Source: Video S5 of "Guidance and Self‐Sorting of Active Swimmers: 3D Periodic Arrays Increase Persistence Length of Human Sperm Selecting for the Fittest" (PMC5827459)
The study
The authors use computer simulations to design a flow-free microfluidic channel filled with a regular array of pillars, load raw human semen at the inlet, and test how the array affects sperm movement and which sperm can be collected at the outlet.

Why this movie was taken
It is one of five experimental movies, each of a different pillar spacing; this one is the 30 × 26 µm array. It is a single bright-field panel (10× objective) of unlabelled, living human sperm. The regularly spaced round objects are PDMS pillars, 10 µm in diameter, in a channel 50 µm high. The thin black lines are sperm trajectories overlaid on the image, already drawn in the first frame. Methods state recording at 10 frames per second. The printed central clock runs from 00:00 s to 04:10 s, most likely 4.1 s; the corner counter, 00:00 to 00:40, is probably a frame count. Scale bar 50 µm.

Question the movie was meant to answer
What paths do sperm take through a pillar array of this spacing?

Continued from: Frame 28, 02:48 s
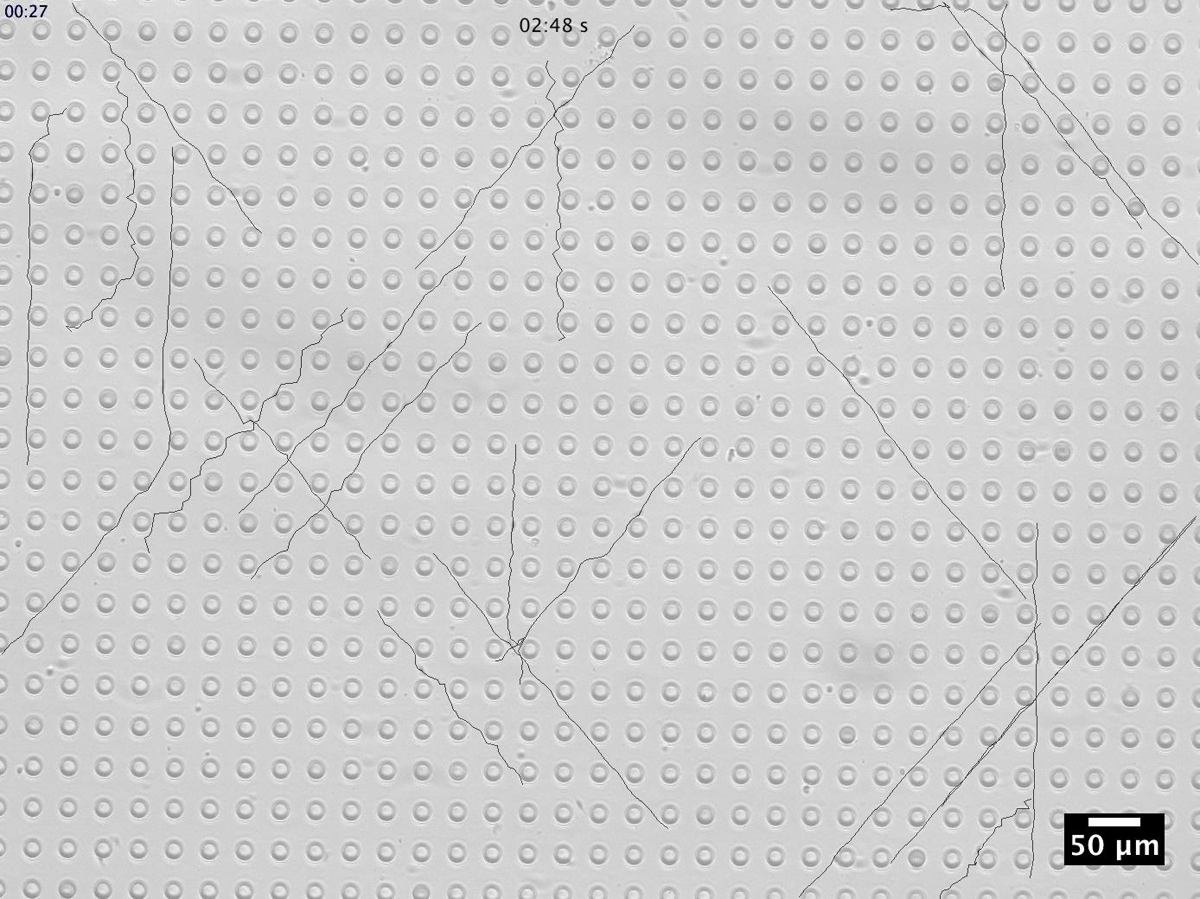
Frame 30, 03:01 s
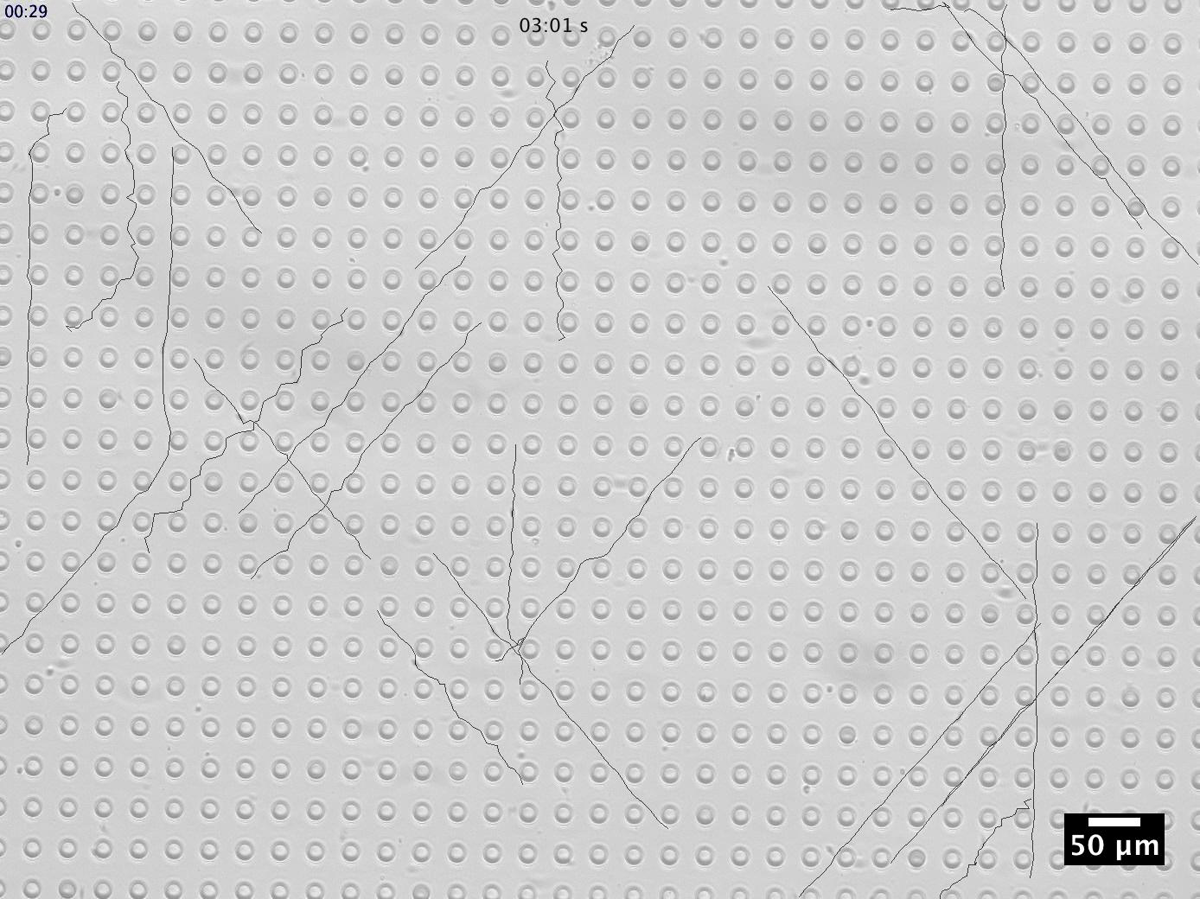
The sperm on the long right-hand diagonal still swims steadily up its track, about 21 µm in roughly 0.2 s, and lies about three-quarters of the way along with 72% of the movie elapsed.

The lattice suggests why such a course is easy to hold. Over its whole length, this cell's path crosses about seven columns in about as many rows, so it lies within a degree or two of the lattice diagonal. I estimate that diagonal corridor to be about 16 µm clear by the printed bar, or only about 10 µm if the nominal spacing is centre to centre. Either way the head fits but its side-to-side swing fills much of the width, so a sperm aligned with it may need only small nudges, whereas one straying off would soon meet a pillar. This agreement favours guidance, though a well-aimed swimmer would look the same.

Other cells show the nudging. At left, the oppositely slanted sperm from the three-cell meeting comes up beside a pillar and follows its right flank, keeping its general heading. Nearby, the sperm that turned into the lane climbs straight on. Rounded bodies stay put.

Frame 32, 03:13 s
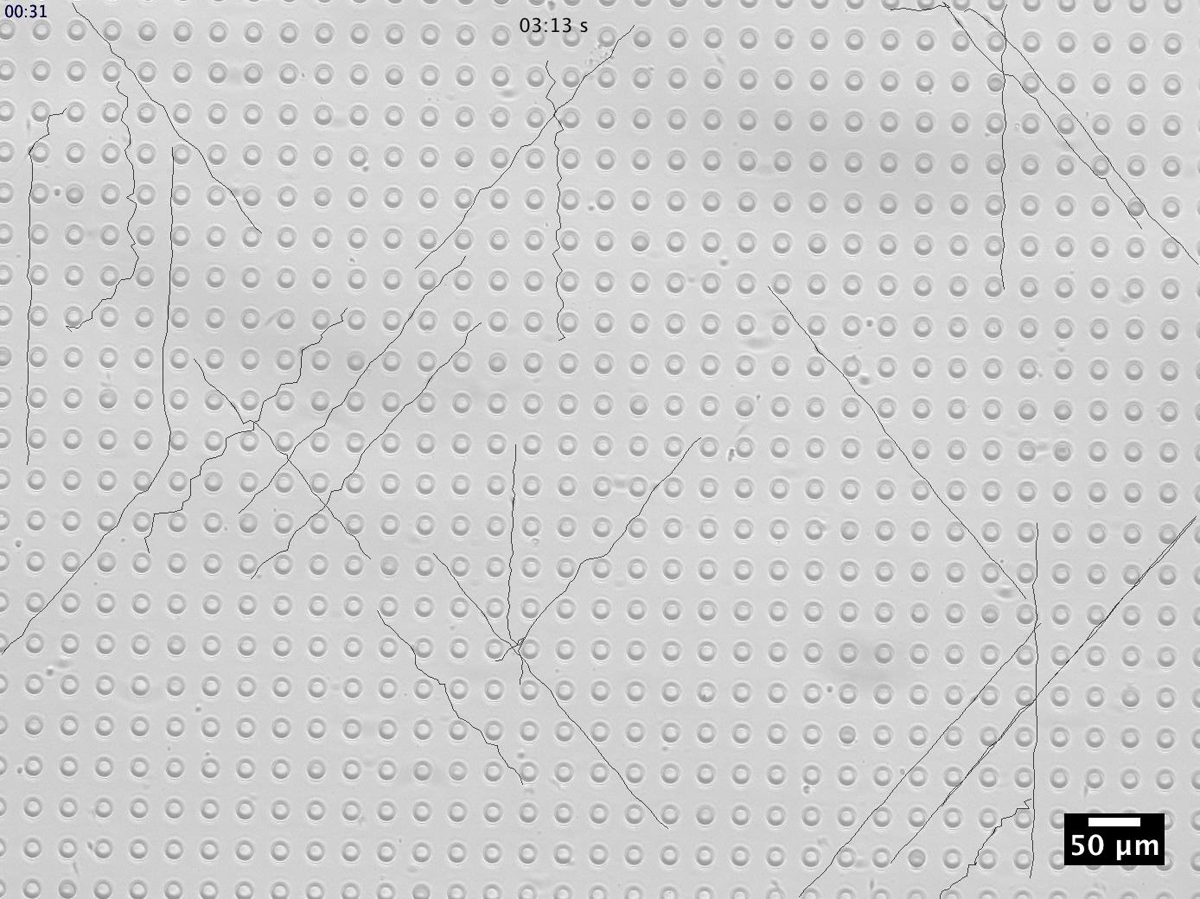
Several sperm climb lanes between pillar columns, at very different speeds. In the lower centre, a tracked cell advances about 12 µm in roughly 0.2 s, near 55 µm/s, and ends about 77% of the way along with 77% of the movie elapsed. At left, the sperm that turned off its diagonal climbs its lane at some 170-190 µm/s, and another at the far left averages about 105 µm/s. The slow cell probably has a weaker or less efficient beat; lane travel itself does not slow sperm. Its track stays near mid-lane, so pillar contact by the head is an unlikely brake, though its long flagellum could still sense the walls.

At the far left, an untracked sperm arriving obliquely runs into the left flank of a pillar just as the lane swimmer passes it. The lane swimmer goes straight on. The newcomer stops with its head on the pillar and its flagellum trailing behind it, the clearest case of a cell held against the wall. The drawn path joins these two cells: it follows the lane swimmer up to the pillar and the newcomer from there, so its bend is not one sperm's turn.

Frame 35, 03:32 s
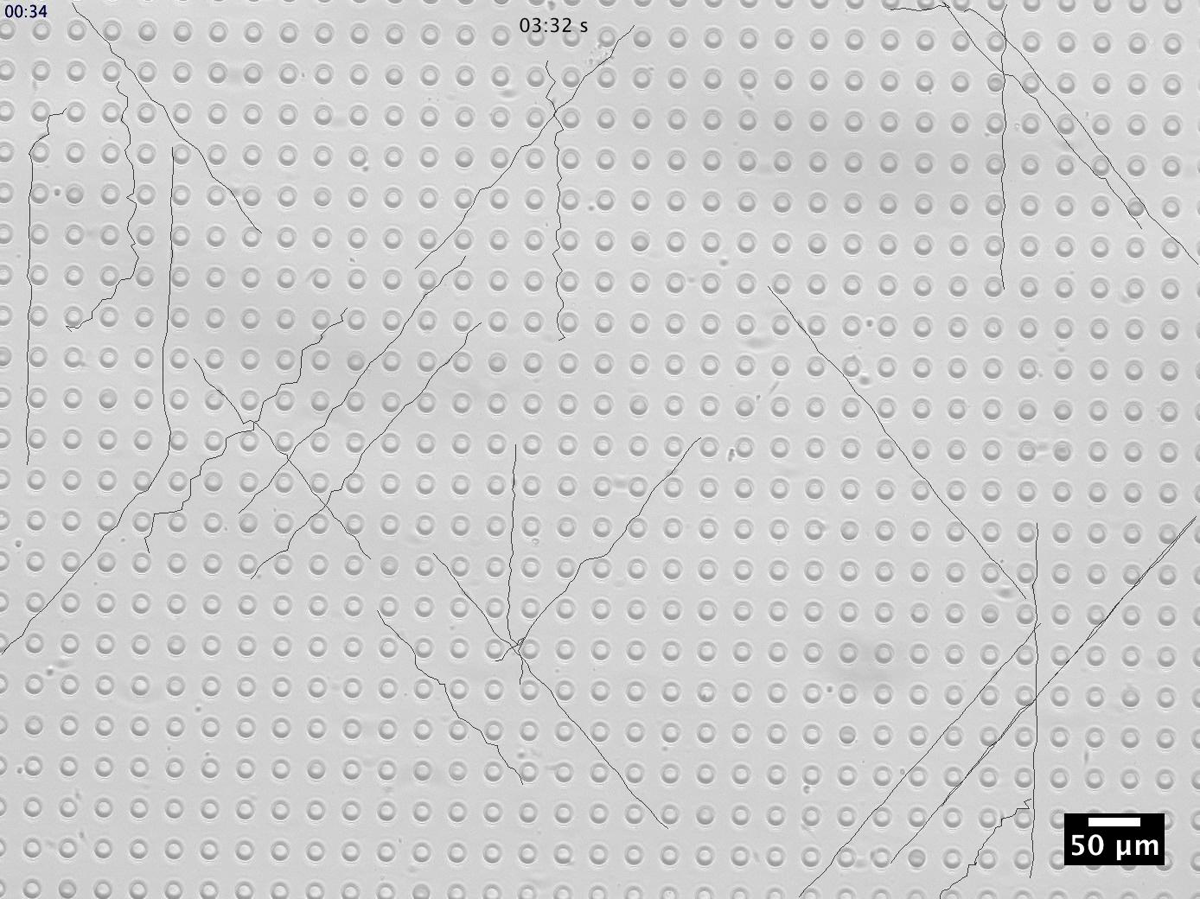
Pillars now redirect two sperm from diagonals into row travel. Near the upper edge at right, a sperm that has held one diagonal across seven columns reaches the lower side of a pillar, and its body swings flat along the row. At left, the oppositely slanted sperm from the earlier three-cell meeting also runs under a pillar's lower edge and flattens in the same way. A head pressed against the underside of a round wall can slide along it, which would carry a cell sideways as both seem to go.

The sperm held on its pillar at the far left works round the upper left shoulder and comes free, after about 0.2 s nearly still. Its flagellum, visible for a moment, kept beating or at least trailing clear of the wall, so thrust probably slid the head round the curve.

The fast untracked diagonal sperm above the left-hand cluster covers about 60 µm in roughly 0.3 s, close to its usual 175-180 µm/s by the printed bar, and passes between pillars without turning. Hyperactivated sperm can whip their heads this fast, but usually along erratic paths, so this straight run more likely reflects a vigorous, near-symmetric beat. Round specks nearby stay put, arguing against flow.

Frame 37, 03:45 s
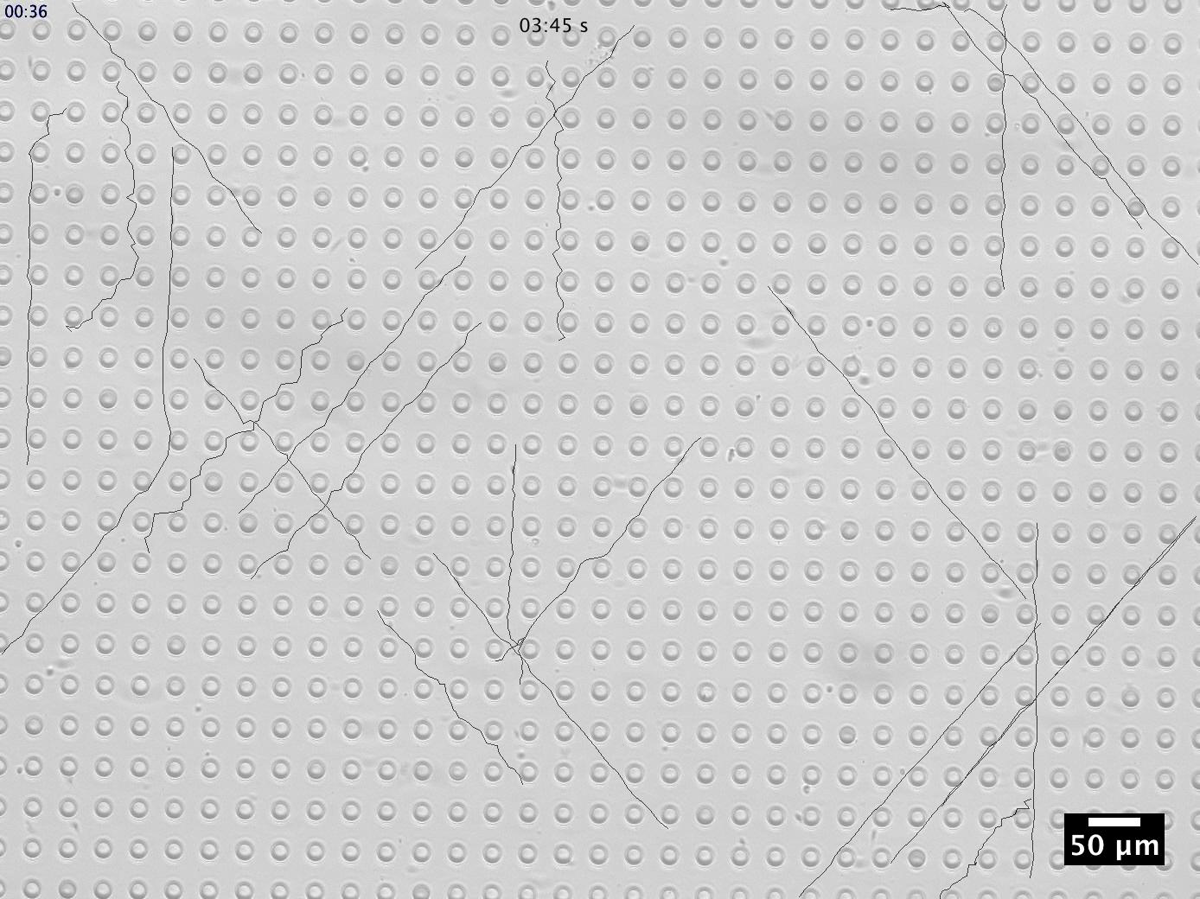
The two sperm turned at pillars now travel along rows. Near the upper edge at right, one runs along the lower sides of successive pillars; at left, the other skims the underside of a pillar and heads toward the next. Both have given up a diagonal of roughly 50 degrees for the row direction, and both move at ordinary swimming speeds, so the turn did not stall them. Row travel is therefore possible at this spacing, although few cells take it.

The lane sperm in the lower centre keeps climbing, about 12 µm in roughly 0.2 s, and lies about 90% of the way along with 90% of the movie elapsed. Its line stays close to mid-lane, so repeated head contact with pillars seems unnecessary to keep it there. Lighter steering through the flagellum, or simply straight swimming, remains possible.

The fast diagonal sperm swims on by about 37 µm, past the next pillar and still on its heading. At the far left, the sperm that had been held by a pillar swims up toward the next one. Nearby round bodies stay put.

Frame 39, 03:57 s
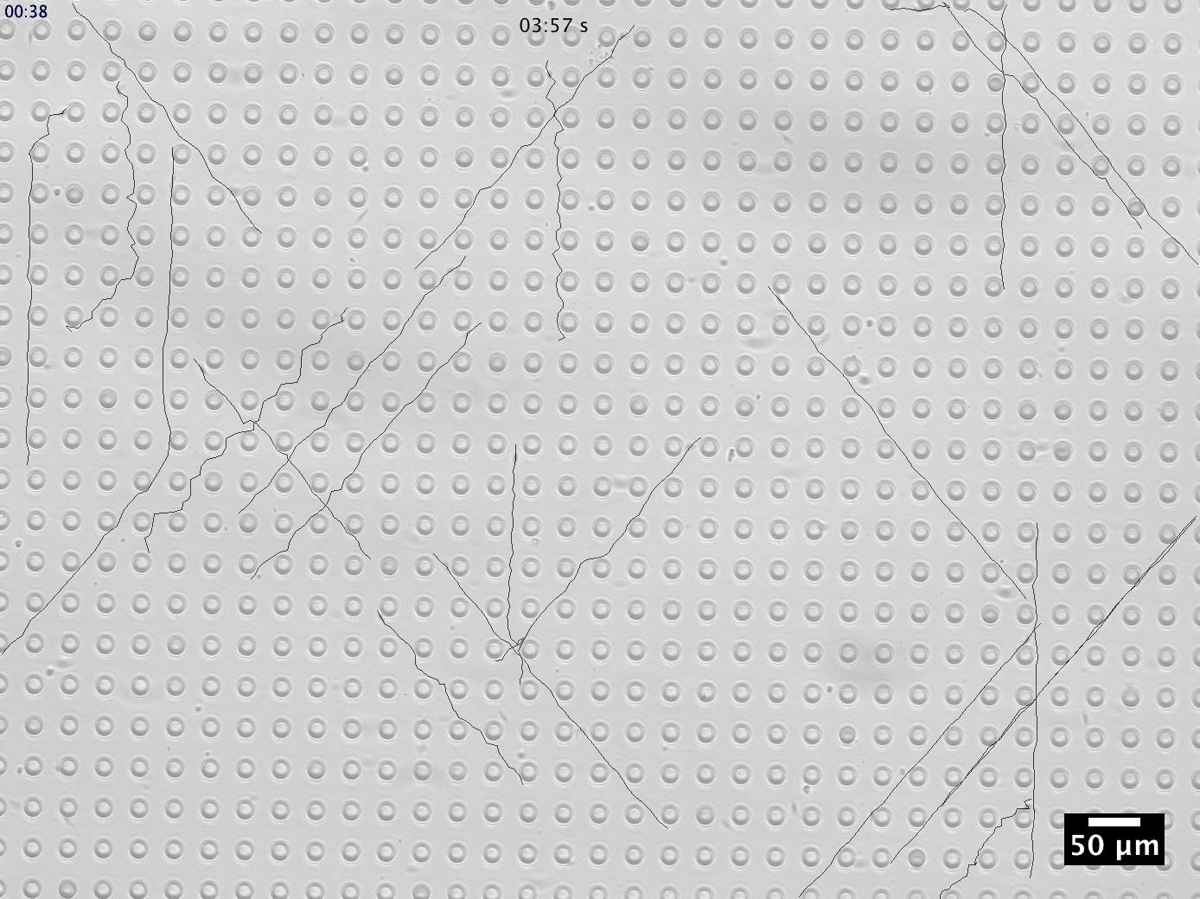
The sperm on the long right-hand diagonal keeps swimming and is nearing the end of its recorded path, still on its original heading. Its dark, tilted body moves up the line by about 16 µm and ends close to the lower edge of a pillar, with the gap between that pillar and its row neighbour just ahead. If the interval is 0.2 s, that is about 77 µm/s, somewhat less than the roughly 95 µm/s seen mid-route. The wall may be adding drag, but an error of a few micrometres in placing the body would also explain it.

At about 95% of the way along with 95% of the movie elapsed, the cell is on schedule, so passing some seven pillar rows has cost it little time overall. It has kept one lattice diagonal for nearly 400 µm by the printed bar, with only small kinks. In open chambers human sperm often curve near surfaces, so this straightness probably favours guidance, but without a pillar-free comparison a naturally straight swimmer remains possible.

The two row swimmers continue along their rows at roughly 105-115 µm/s, so their turns at pillars have lasted. Round bodies beside the track have not moved.

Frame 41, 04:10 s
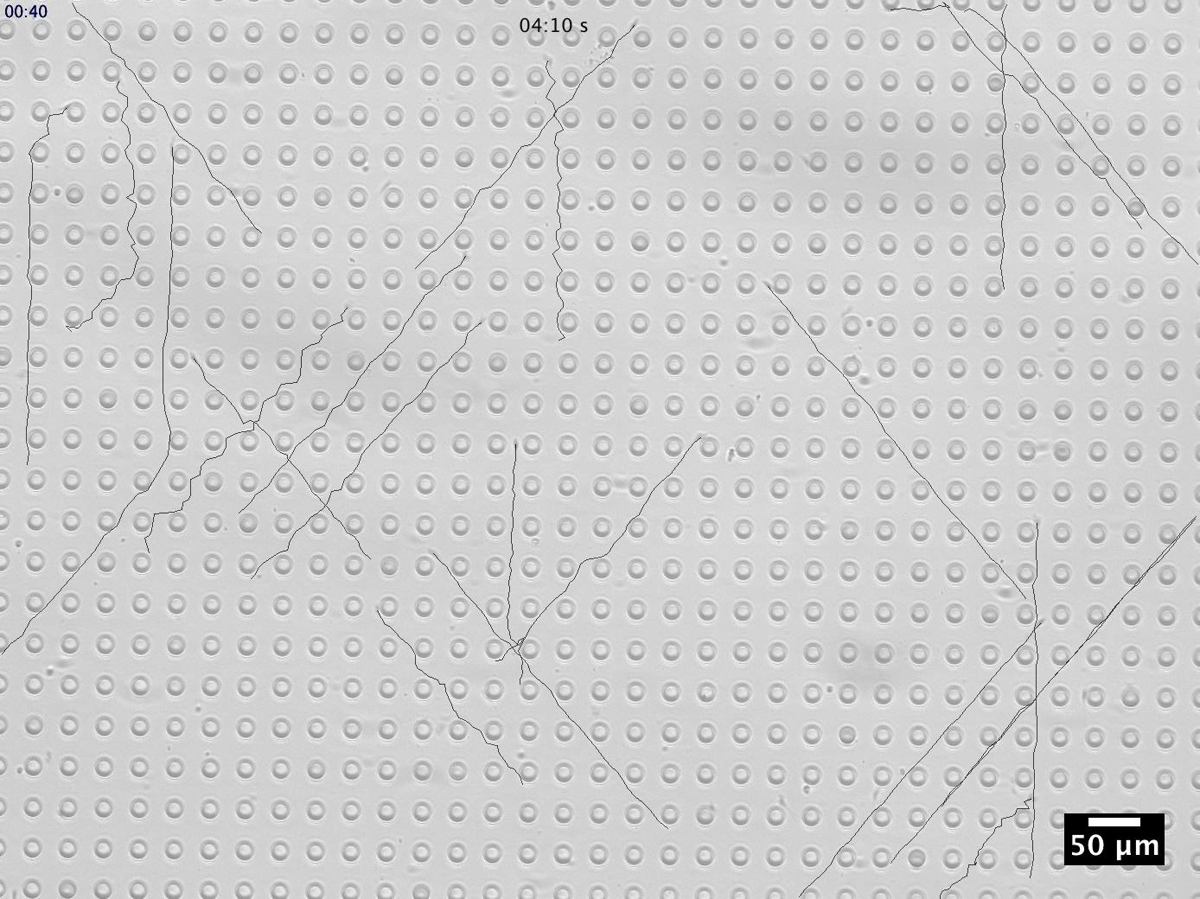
The sperm finish the recording still swimming. At least eight tracked cells reach the upper ends of their drawn lines together, among them the long right-hand diagonal, the long middle diagonal, the staircase and the lower-central lane. Over roughly 0.2 s the right-hand cell gains about 16 µm (near 77 µm/s, the same modestly lower pace as just before) and the lane cell about 13 µm (near 60 µm/s). Their arrival together supports the assumption that these tracks span the movie, and confirms their upward direction. The two sperm turned by pillars are still running along their rows.

These cells cross the array by sustained beating. Most kept a diagonal or a lane throughout; a few were slowed, held for up to half a second, or turned onto a new lattice direction at a pillar. Of the sperm followed, one swam downward and the rest entered travelling up, so the pillars changed headings without visibly turning cells back. Contact at pillars and the match with lattice directions together favour guidance, probably through repeated small wall and flagellar interactions. Without a pillar-free control, naturally straight swimming remains possible for the cells that never turned. Round bodies remain still, so flow did not carry these cells.

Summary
Human sperm swim by their own flagellar beating through still fluid between PDMS pillars. Specks and round bodies shift by less than 0.2 µm in the whole recording, so flow does not carry the cells. About 25 to 33 sperm can be followed at any time, at a median of about 90 µm/s (roughly 50 to 175), and almost all swim toward the same side; one downward swimmer enters near 02:42. Most keep a lattice diagonal or a column lane. Pillars visibly affect some of them. From 00:37 to 01:02 two diagonal swimmers reach pillars, slide round them and resume their headings, one after slowing by half. From 01:21 to 01:46 a sperm swings from diagonal to lane between two pillars, and from 02:17 to 02:48 a faster one does so at a pillar where three sperm meet. A slow sperm is held against a pillar for about half a second around 02:05 to 02:36, and another briefly from 03:07. From 03:26 two sperm turn at pillars' lower edges and run along rows. At 04:10 the tracked cells that remain reach the ends of their lines, still swimming. Speeds assume the clock spans about 4.1 s and use the printed bar; pillar pitch by that bar is a third larger than 26 × 30 µm, so true speeds may be about a quarter lower.

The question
Largely yes. At this spacing sperm, tracked or not, mostly follow the lattice diagonals in both orientations, about two-thirds of all short path segments lying within 6 degrees of a diagonal and one-fifth within 10 degrees of the column lanes. Row travel is rare and appears only after a turn at a pillar. Some routes are nearly straight, others staircases or zigzags, and several switch direction at a pillar. One drawn bend, at the far left, joins two different cells. Guidance is well supported though not proven: the oblique sperm here run at a median of 49 degrees to the rows, where the lattice diagonal is 49, and in the study's movie with closer rows they run at 40, where the diagonal is 40. In its 26 × 26 movie, headings are far more mixed, with many row swimmers and curved paths. There is no pillar-free control, swimming height is unknown, and the movies may differ in sample and timing.

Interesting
First, nearly all sperm travel the same way without flow, whereas the 26 × 26 movie shows mixed directions. They may be a front of cells leaving the inlet that the diagonals keep from turning back, or the two movies may simply have been taken at different times after loading. Confidence is high for the pattern and low for the cause; recording each array at fixed times after loading would test it.

Second, meeting a pillar has very different outcomes: brushing past, sliding round, stalling, or switching to a lane or row. Two fast sperm on nearly parallel approaches reached one pillar together; one kept its diagonal and the other turned about 40 degrees into the lane. Small differences in aim may decide, or the close neighbours may have pushed it. Confidence is high that the turn occurred and moderate that the pillar caused it; many encounters sorted by offset from the pillar centre would tell.

Third, one sperm's staircase repeats at about the pillar spacing while neighbours swim smoothly. It may be nudged by each pillar, or its head swing may be undersampled. Confidence is low; imaging at 200 frames per second or more, with the flagellum and height resolved, would separate these.

